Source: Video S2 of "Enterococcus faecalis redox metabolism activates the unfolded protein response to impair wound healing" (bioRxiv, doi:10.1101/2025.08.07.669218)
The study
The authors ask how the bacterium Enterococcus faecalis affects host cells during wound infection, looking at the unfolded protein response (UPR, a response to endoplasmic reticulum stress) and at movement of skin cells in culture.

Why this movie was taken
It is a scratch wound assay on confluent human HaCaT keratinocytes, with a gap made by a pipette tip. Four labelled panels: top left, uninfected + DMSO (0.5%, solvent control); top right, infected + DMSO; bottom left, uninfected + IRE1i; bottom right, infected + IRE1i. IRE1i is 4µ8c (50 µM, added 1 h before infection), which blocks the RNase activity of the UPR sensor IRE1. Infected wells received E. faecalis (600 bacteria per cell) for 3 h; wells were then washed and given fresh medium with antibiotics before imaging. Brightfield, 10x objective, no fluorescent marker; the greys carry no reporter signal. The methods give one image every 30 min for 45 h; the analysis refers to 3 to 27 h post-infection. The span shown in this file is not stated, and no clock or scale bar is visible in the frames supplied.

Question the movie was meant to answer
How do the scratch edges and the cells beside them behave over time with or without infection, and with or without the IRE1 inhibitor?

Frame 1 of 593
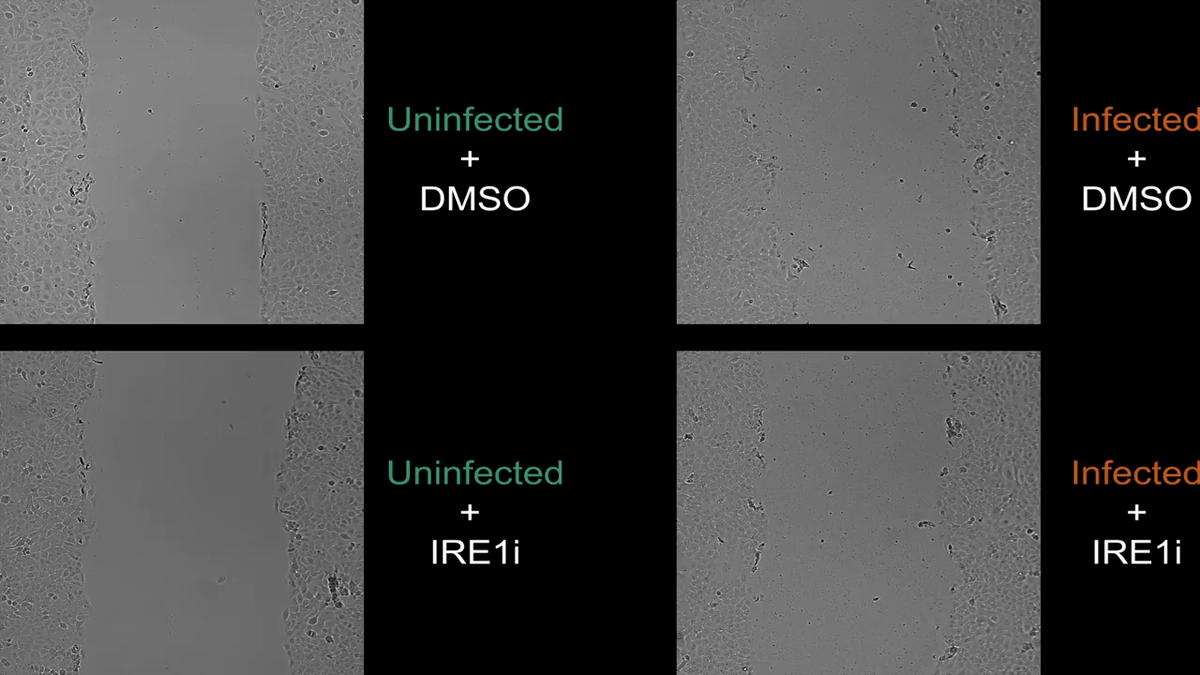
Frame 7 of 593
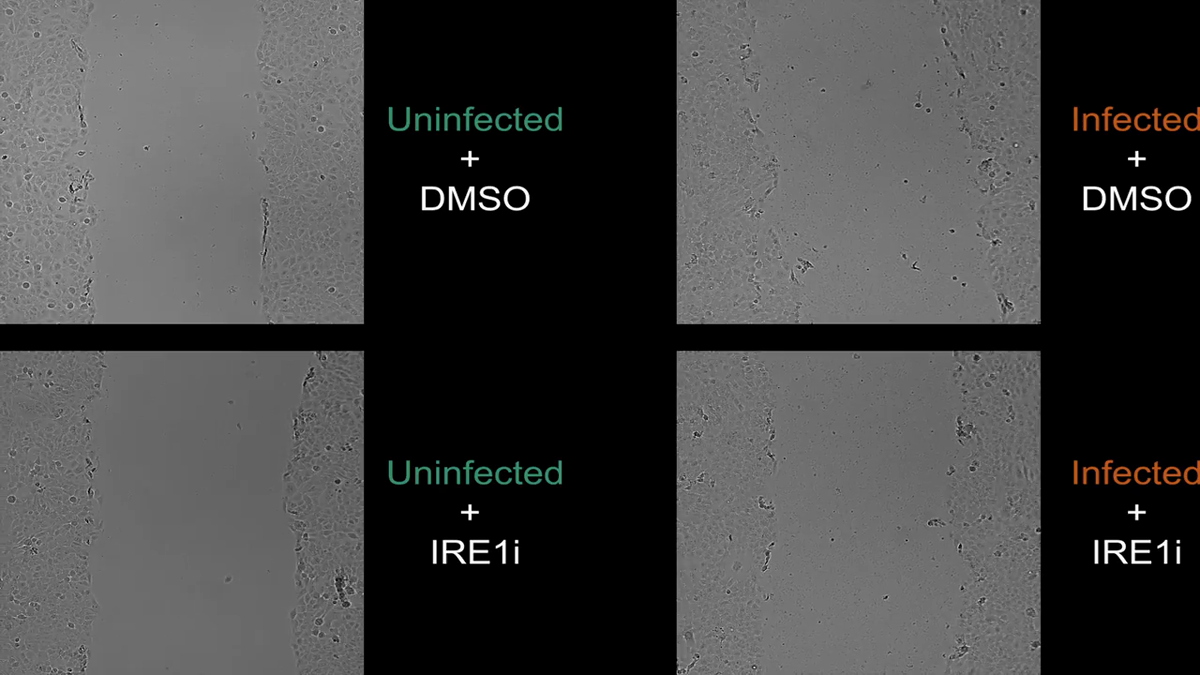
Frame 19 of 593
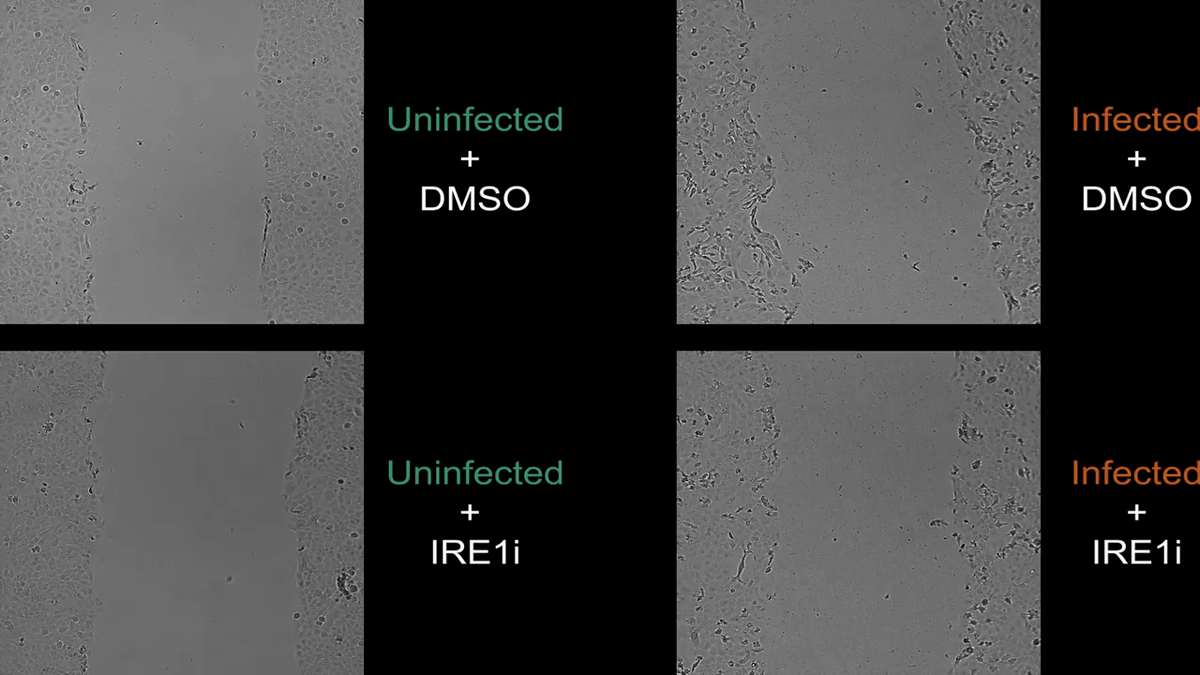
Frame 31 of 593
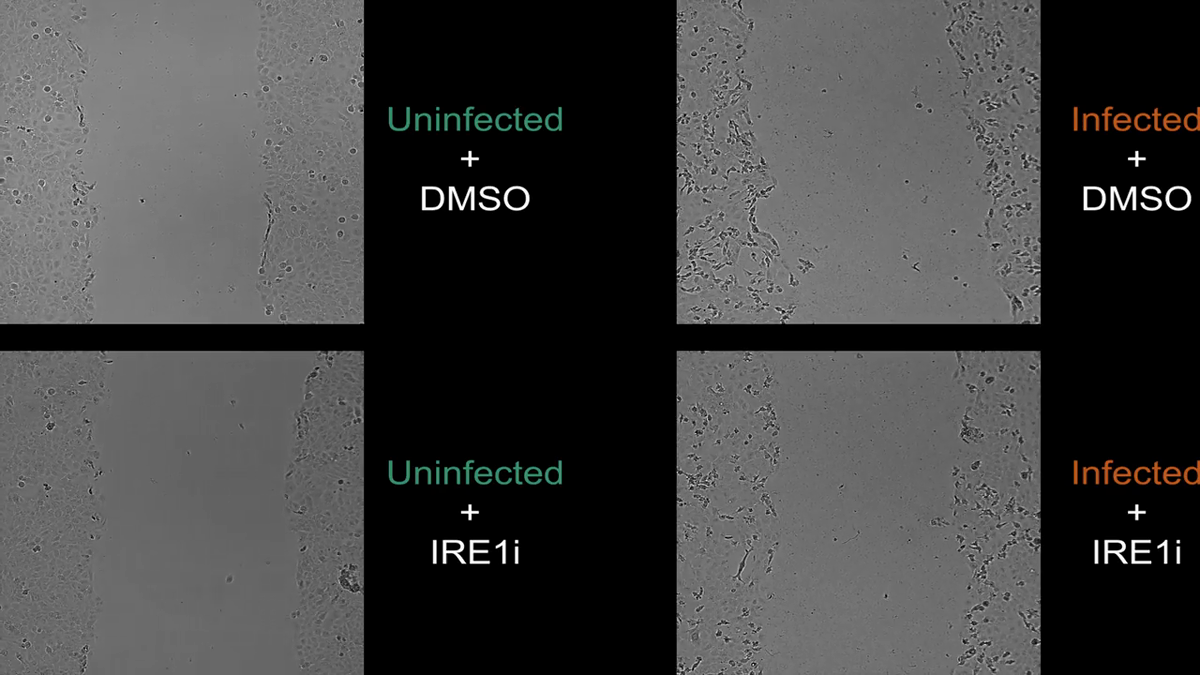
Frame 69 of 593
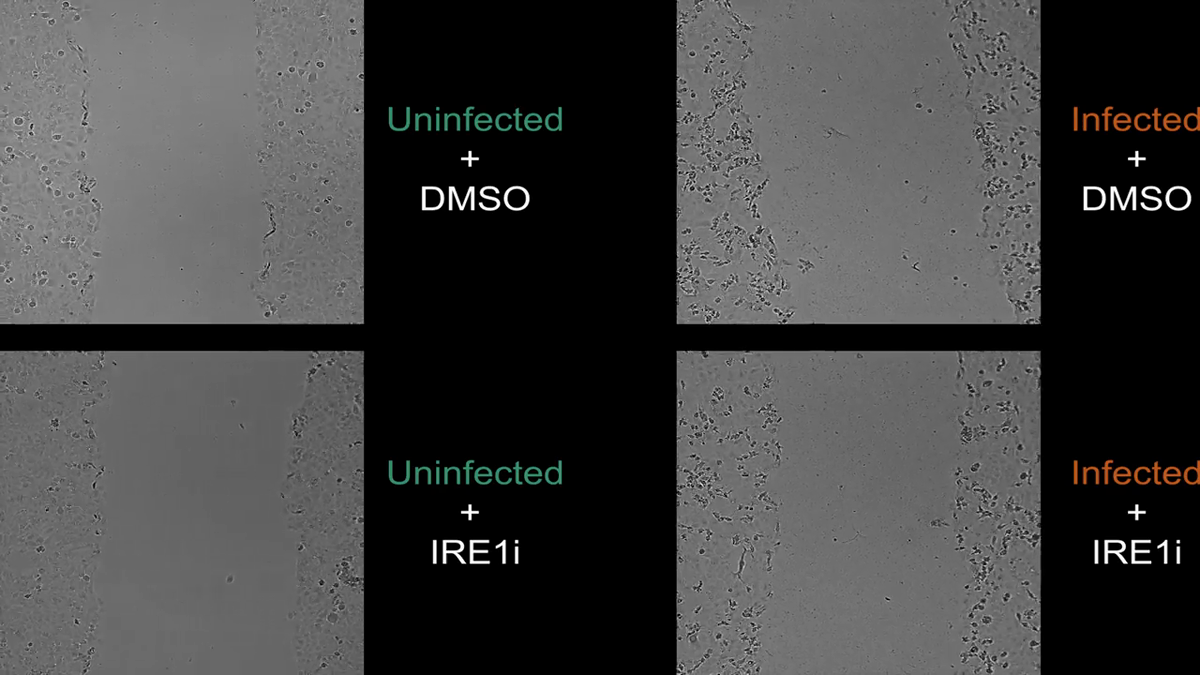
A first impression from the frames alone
Delayed, near-synchronous sheet collapse that seems to start on one side. Seen: the sheet is cobblestone at frame 1, a few cells near the lower left margin darken by frame 7, much of the left flank is spindly by frame 18, and dark compact cells fill both flanks by frames 19-31. At one image per six frames and 30 min per image, most of the change takes 1-2 h, after bacteria were washed off and antibiotics added. Inference: the timing fits a threshold, such as accumulated toxin, regrowth of surviving or intracellular bacteria, or a delayed host death programme. The left-first order could reflect a signal or toxin spreading from a focus, or simply uneven bacterial load. A slow continuous loss of motility would not look like this.

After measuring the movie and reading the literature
Infected skin cell sheet contracts within two hours
In two of three separate fields infected with Enterococcus faecalis and given no blocking drug, many skin cells on both sides of a scratch shrank and darkened within about two hours, with neither side clearly first; the paper already reports the early edge retraction, and the cause is not tested here.

First, the limits. No movie carries a death dye or oxidant sensor, and images are 30 min apart, so cause and death are untested. The strong collapse appears in 2 of 3 independent untreated wild-type fields: this well and Video S1. Video S6 barely changes. S3 and S4 reuse wells already counted.

Where it occurs, the change is quick. The left dark fraction goes 3.3, 5.3, 10.2, 13.5, 15.1% over five images, the right 4.4 to 11.9%, then both stay nearly flat. With image 1 at 3 h after infection (inferred), most of it falls at about 3.5-5 h. The gap hardly changes, and cobblestone cells become spindly or compact. None of 8 distinct non-infected panels and none of 3 deltaEET panels collapse.

One side first is not supported: half-rise is at image 3.20 left and 3.10 right. There is some local order. The lower left flank leads its upper part by about 35-40 min while the right flank is flat; across both flanks, onset is weakly earlier towards the bottom, and S1 leans the same way. Tiles beside dark tiles darken more often in most steps, but this could be single cells covering two tiles, and it does not extend to tiles two away. Uneven exposure is simpler than a wave; neither is excluded.

The delay after washing is less striking than it looked. The paper's counts leave around 10^7 CFU/ml at 4 h, falling by 5-6 h, so contraction overlaps bacterial killing, and regrowth is unlikely. Absence in deltaEET panels argues against washes and antibiotic.

Oxidative injury tied to bacterial electron transport is the best reading, resting on the paper's superoxide and lipid-oxidation data. Several results go against peroxide as the carrier: H2O2 alone does not collapse the sheet, infected cells with H2O2 stay about flat, and S6 catalase panels rise no less than media in raw counts. I therefore give it about 55%.

The IRE1 inhibitor does not prevent the event in the one field seen. Onset is later, but intervals overlap at a stricter threshold, and its size matches uninhibited S1, so no inhibitor effect is claimed.

The paper reports retraction by 6 h as shrinkage or detachment, plots it, and proposes ferroptosis; the published version says the same. Its stills and death assays straddle the event. Trypan blue cytotoxicity there is about 10% at 24 h, from a different experiment, so contraction without death is only suggested. What is left as new is a finer time course, a small addition.

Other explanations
1) Spreading ROS or ferroptosis wave, about 12%. For: gradient in the left flank; bottom tends to lead in both strong fields; dark neighbours raise the chance of darkening in all 5 steps in ID (e.g. 0.217 v. 0.123; 0.242 v. 0 of 36) and 4 of 5 in S1. Against: flanks have equal half-times; right flank here is flat; tiles two away do no better consistently than far tiles (0.120 v. 0.126); S1 first step is reversed (0.067 v. 0.101). Adjacency may be one cell covering two tiles. 30-min sampling cannot settle it.
2) EET-dependent damage not carried by peroxide (redox, iron, contact), about 20%. For: H2O2 alone fails; S6 catalase panels not clearly lower. Untested.
3) Delayed IRE1-driven death, about 5%. Against: inhibitor well also collapses; tunicamycin well does not.
4) Regrowth or intracellular bacteria, about 3%. Against: falling extracellular counts; intracellular bacteria untested.
5) Wash, antibiotic or lysis products, about 3%. Against: uninfected and deltaEET wells handled alike without collapse.
6) Focus or drift, about 2%. Shift 5 px, 13 px in IRE1i; cells change shape.

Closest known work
Nearest: PMC12810646 (passages opened), the published version: same retraction, EET/ROS cause, ferroptosis hypothesis. What is left is only the 30-min time course and spatial order. PMC12838318 (passages opened): E. faecalis H2O2 makes oral keratinocytes apoptotic at 24 h, blocked by catalase; no scratch, no early imaging. PMC8230121 (passages opened): group A Streptococcus retracts HaCaT scratch edges rapidly from about 8 h through plasminogen activation; different bacterium and cause. PMC3909332 (abstract opening only): streptococcal H2O2 and epithelial death. PMC11639682 (abstract opening only): ferroptotic trigger waves, about 5.5 um/min; not established here.

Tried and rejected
Left-first order: not supported by half-times. Wave: three foci and a neighbour test; mixed, left open. IRE1i delay: half-rise 3.9-4.1 v. 3.1-3.2, intervals apart, but at the stricter threshold 4.1-4.2 v. 3.6-3.7 with overlapping intervals. IRE1i smaller rise: dropped, because uninhibited S1 rises equally little (6.2, 6.6 v. 6.0, 5.8). Dead or alive: 30-min image correlation rises 0.25 to 0.53 in infected+DMSO, but uninfected+IRE1i is also about 0.5, so uninformative. Catalase rescue of this step: S6 gives no support. Wave speed: no reliable scale. Late dark fraction in uninfected wells reaches 8-10%, so only the early window was used.

